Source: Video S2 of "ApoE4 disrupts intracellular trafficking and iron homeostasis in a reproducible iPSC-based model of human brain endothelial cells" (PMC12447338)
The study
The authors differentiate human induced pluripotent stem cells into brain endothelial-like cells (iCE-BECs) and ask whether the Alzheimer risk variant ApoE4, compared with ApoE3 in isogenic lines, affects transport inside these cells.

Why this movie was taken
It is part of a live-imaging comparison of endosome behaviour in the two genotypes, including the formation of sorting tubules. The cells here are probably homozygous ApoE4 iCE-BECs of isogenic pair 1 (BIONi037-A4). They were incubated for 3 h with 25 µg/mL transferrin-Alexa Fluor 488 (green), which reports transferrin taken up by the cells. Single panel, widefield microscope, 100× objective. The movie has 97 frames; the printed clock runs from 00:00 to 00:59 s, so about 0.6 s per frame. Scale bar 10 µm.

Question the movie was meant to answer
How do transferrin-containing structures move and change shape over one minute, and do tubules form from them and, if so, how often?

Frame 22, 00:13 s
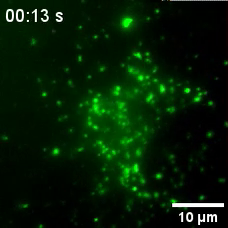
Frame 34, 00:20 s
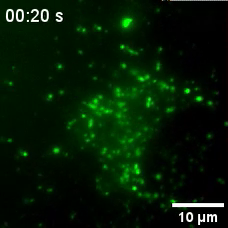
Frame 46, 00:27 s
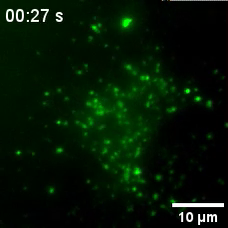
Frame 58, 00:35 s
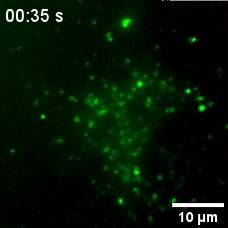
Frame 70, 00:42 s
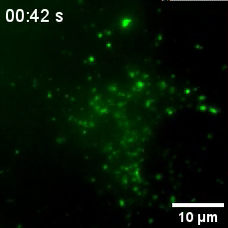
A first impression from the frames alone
Tapering tail drawn from a bright clump toward the crowd's centre and then fading. Frames: after the oblique streak regroups, the clump has a pointed inner end. In frames 42-46 a thin, smooth, dimming tail of about 2 µm extends from it toward the next group of endosomes, and it is hard to see by frame 50. The notes describe this interval as regrouping into a clump and do not list the tail. Inference: a smooth taper from a brighter body looks more like membrane drawn from a donor endosome than a row of equal beads does, so it is a further tubule candidate. A dim row of small vesicles would look similar.

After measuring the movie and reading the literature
A faint spot arrives beside an endosome clump
In this one event, what looked like a membrane tail growing out of a bright group of transferrin-filled compartments is more likely a faint separate spot that came in from the other side and rested next to the group for about 8 seconds; whether a thin link then joined them is not settled.

Two limits come first. This is one event in one cell, and the decisive step lasts three frames. And a test I added went against part of my own explanation: optical blur between two spots does not fully account for the smooth link in frames 48-52.

The first reader saw a thin tail taper from a bright clump of transferrin-filled endosomes and proposed a sorting tubule. A dim feature is there, for about 8-9 s (frames 42 to about 56). Its history does not fit a tubule growing outward.

A bright endosome on the clump's inner side in frames 31-37 draws back into it by frame 40, leaving a wedge. A dark gap lies beyond it through frame 41, and a faint patch lies on the far side between two steady endosomes. Along the row, that faint signal lies at x119, then 116, then 113, nearer the clump each time (frames 39, 41, 42), with loss behind and gain in front. Equal changes occur at 10 of 4,246 random dim positions, but I chose the site after looking, and in smoothed data the middle step is not the brightest point. In frames 42-45 the far end is a separate maximum; in 46-51 the link is an even plateau; in 53-54 a remnant is cut off from the clump.

Could the method see real outward growth? In the ApoE3 movie, one streak beside a bright spot advances outward over frames 56-61 and detaches in frame 62. The event here shows no such advance. That is one control, not a comparison of genotypes.

I therefore favour arrival of a separate spot from the far side (about 60%), with a later membrane link possible (about 22% within that). A tubule from the clump remains possible (about 17%), as does overlap of unrelated spots in depth (about 18%). That the spot is a vesicle, how it moves and whether cargo passes are inferred, not tested.

The paper reports fewer tubules in ApoE4 cells. Figure 5G shows this cell but marks other structures; Supplementary Figures 4, 5 and 7 add no live tubules. Tubules were counted by hand on projections of two planes 1 µm apart. Small vesicles visiting sorting endosomes for seconds are already described in worms and HeLa cells (PMC9359993), so little here is new. The modest lesson from this one case: the frames before a still-image taper matter more than its shape.

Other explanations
1. Arrival followed by a thin membrane link (contact and release): about 22%, raised after the blur test. For: extra line favoured in 5 of 5 frames 48-52, plateau after arrival. Against: a second unresolved dim vesicle in the gap would fit as well; single colour; frame 56 also favours a line (2.9).
2. Sorting tubule drawn from the clump (first reader): about 17%. For: smooth link in frames 46-52 and a cut-off end spot in 53-56 resemble fission; growth faster than one frame (0.62 s) would be missed. Against: far end seen first on the opposite side; no stepwise outward growth, unlike the ApoE3 streak; no monotonic taper in frames 42-45.
3. Overlap of unrelated spots in depth, or focus change: about 18%. For: two planes 1 µm apart were imaged and counted on maximum projections; whether this movie is projected is not stated. The weak middle step also fits one spot dimming and another appearing. Against: matched, neighbouring gain and loss.
4. Compression artefact as sole cause: about 5%. Frame 43 is partly copied; other frames change.

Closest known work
Nearest opened: PMC9359993 (passages). Small Rab5, Rab10 and Rab11 vesicles dock on SNX1 sorting endosomes in worms and HeLa cells and leave again, with residence times in steps of 7 s (worms) or 4 s (HeLa) and cargo signal rising or falling. Same: a small spot sits beside a larger endosome for seconds. Differs: two colours and tens of events; here one unlabelled event, so the similar duration proves nothing. What is left as new: nothing beyond one unproven example in an ApoE4 brain endothelial-like cell.
PMC12447338 (opened; source): counts sorting tubules in these cells; does not mark this event.
PMC5179261 (opened, passages): automated endosomal tubule counts with a 2 µm minimum; the thin part here (about 1.5 µm) would fall below it; different cells and marker.
PMC6513804 (opened, passages): review of tubules in brain endothelium; cites Villasenor 2017, which I did not read.
PMC5412567, PMC6261251: search results only, not opened.

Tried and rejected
Spoke detector around bright spots: this tail scores 15.5-22.8 in frames 42-52; among 3,635 bright-spot observations the best spoke exceeds 12.7 in a quarter and 21.7 in a tenth, so the score is not rare. Its 95 persistent spokes (main) and 47 (other movie) are not validated tubules, and I did not compare genotypes with them. Single-peak trackers often returned the brighter neighbour or nothing at frames 38-43; row profiles and difference images replaced them. The blur-only explanation of the smooth link, which I held first, was tested and not supported in frames 48-52. A profile along a long ApoE3 tubule (frames 27-37) was confused by neighbouring endosomes and not used. Drift and saturation rejected. Cannot be run here: two-colour labelling, depth separation, raw uncompressed data, cargo transfer.

